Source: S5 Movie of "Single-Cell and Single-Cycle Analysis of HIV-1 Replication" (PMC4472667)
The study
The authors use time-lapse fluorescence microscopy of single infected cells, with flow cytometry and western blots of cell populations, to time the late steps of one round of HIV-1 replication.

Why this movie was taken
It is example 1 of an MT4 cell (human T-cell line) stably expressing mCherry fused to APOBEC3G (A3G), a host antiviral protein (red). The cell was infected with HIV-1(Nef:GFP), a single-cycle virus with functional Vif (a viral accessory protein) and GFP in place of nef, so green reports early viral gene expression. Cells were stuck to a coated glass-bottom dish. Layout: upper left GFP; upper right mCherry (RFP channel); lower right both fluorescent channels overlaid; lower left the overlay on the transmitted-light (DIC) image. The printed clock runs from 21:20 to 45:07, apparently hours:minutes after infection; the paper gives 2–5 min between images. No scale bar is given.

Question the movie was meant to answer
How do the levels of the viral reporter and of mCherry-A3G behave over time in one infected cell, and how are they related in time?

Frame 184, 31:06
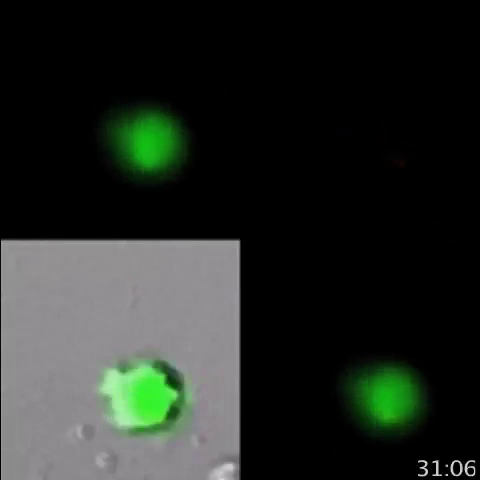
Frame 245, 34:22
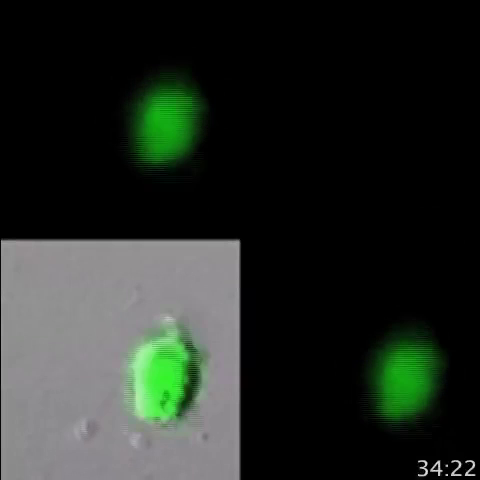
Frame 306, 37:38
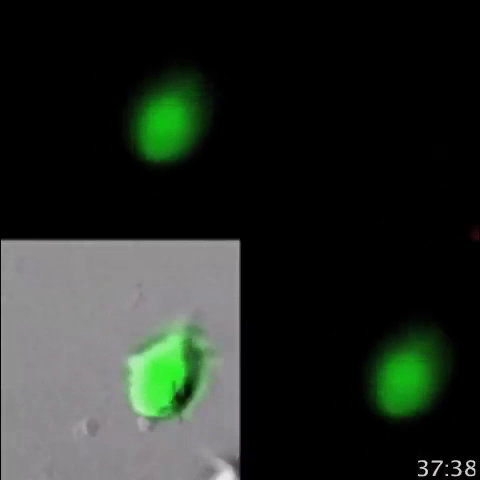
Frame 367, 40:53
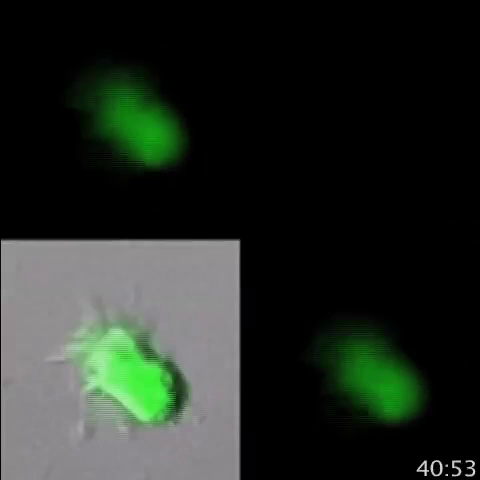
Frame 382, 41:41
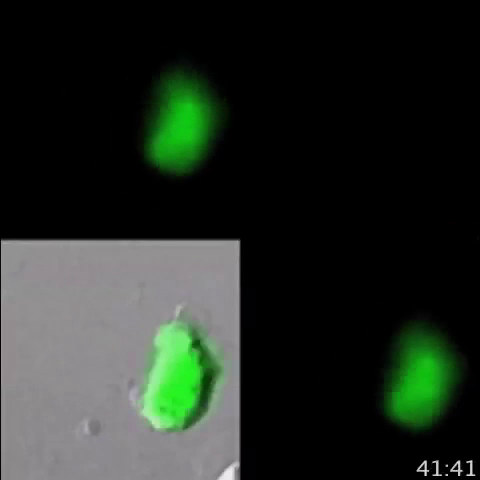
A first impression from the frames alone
Early-gene reporter accumulates in two phases: a near-stop as A3G disappears, then a second rise about ten hours later. Frames: GFP climbs fast until about 31:30, is nearly flat for about nine hours, then rises again from about 41:10 in both stretched and compact shapes. The later, brighter frames (42:07, 42:58) show that the plateau was not a display ceiling. Known: Rev exports intron-containing RNA, and Nef-type messages are fully spliced. Inference: the plateau may be Rev diverting RNA from full splicing, or slower transcription. The second rise may be renewed transcription, a cell-cycle change or relief of a limit on translation. The background does not predict a second rise. A slow focus change is not excluded.

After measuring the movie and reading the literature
HIV early-gene reporter pauses, then climbs again
In the filmed infected T cell, and in two of five others checked, the early HIV reporter rises fast, nearly stops for hours, then climbs again; the cause is untested, and in the filmed cell growth could account for about half of the late gain.

The tests that would settle the cause cannot be run here: there is no constitutive marker, depth-integrated GFP, RNA count, DNA content or Vpr-negative control. What follows is mainly about whether the pattern is there.

In S5 the infected T cell switches on its early-gene GFP at about 28 h, brightens steeply for about three hours, then almost stops. Whole-cell GFP creeps up at 1.5% per hour until about 39:50 and then at about 6% per hour, ending about 60% above the start of the plateau. The observation is confirmed, although the pause is a creep and the break comes about an hour before the time noted.

The usual artefacts do not explain it well. No pixel was at ceiling in sampled frames, frames of matched peak brightness still show the rise, and focus is stable. Against this, peak brightness, the paper's own measure, shows only a weak break, and green lamp drift has no control. The printed clock runs backwards at the end; those frames were left out.

The pattern is clear in two of the five other early-reporter movies, S2 and S4, making 3 of 6 cells. S6, S1 and S3 are not clear. The break comes 3 to 15 hours after onset, so ten hours is not a rule. Bleed-through was not measured in S2 and S4, but cannot act in S5.

The cause is open. The cell enlarges steadily: area grows 19% and estimated volume about 29%, against 53% for GFP. Growth could therefore account for about half of the gain; GFP per volume rises 13-18%, late, and area itself has no break. In S2 and S4 the late reporter keeps rising while the early one resumes, which does not favour relief of Rev diversion, but S5 has no late reporter. Vpr is known to raise HIV expression; its role here is a guess. A3G loss is an unlikely cause of the plateau, since one delta-Vif cell plateaus with A3G intact.

The authors report the plateau, call it unexpected and suggest Rev. Fig 2C plots a clear later rise in one Nef:mCherry cell but only drift in the Nef:GFP cell; Fig 5B shows a small late gain, and none in the delta-Vif cell by 30 h. S2-S4 Figs are too short to tell. A Tat-Rev model oscillates far too slowly. What is left as new is small: an unremarked second rise in some cells, probably partly growth.

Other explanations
1) Optical or display artefact in S5 (focus, compaction, display mapping, lamp): about 20%. Against: checks. For: peak brightness barely breaks, there is no green reference, and some shape dependence.
2) Relief of Rev diversion: about 15% for the second rise. For: the paper proposes Rev for the plateau. Against: in S2 and S4 the late reporter keeps climbing as the early one resumes. S5 itself has no late reporter, so not tested there.
3) Bleed-through of the late reporter into the early channel: could contribute in S2 and S4, cannot act in S5 or S6. Against: late signal spares the cell centre while early signal fills it; not measured.
4) Slow transcriptional or chromatin change: about 15%, untestable.
5) Tat-Rev oscillation: about 3%; the modelled periods I read exceed 150 h.
6) A3G loss causing the plateau: about 2%; the one delta-Vif trace in Fig 5B plateaus with A3G intact.

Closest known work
Nearest: PMC4472667 (source, opened). Same: early reporter plateau, and one plotted trace with a later rise. Left as new: only that integrated GFP in S5 re-accelerates at about 40 h, and that 3 of 6 movies show this.
PMC7295576 (opened, passages): Vpr arrests cells in G2/M and raises HIV reporter expression, by live imaging and FACS; different viruses and cells, no plateau-then-rise in the passages read.
PMC3899331 (opened, passages): live imaging of Vpr G2 arrest, states that the LTR is most active in G2; HeLa cells, no viral reporter kinetics.
PMC4303933 (opened, passages): Tat-Rev model with oscillations, periods above 150 h; theory only.
PMC9145009 (abstract only): single-cell Rev-dependent export imaging.

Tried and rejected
Rejected for S5: display ceiling in sampled frames, cell compaction, focus drift, repeated frames. Rejected as rules: a fixed ten-hour delay (breaks 3-15 h after onset) and repetition in every cell (clear in 3 of 6). Rejected as cause of the plateau: A3G loss (one delta-Vif trace). Sought and not found: a break in DIC area matching the GFP break; a clear break in peak or median GFP. Not excluded: green lamp drift in S5, bleed-through in S2 and S4.

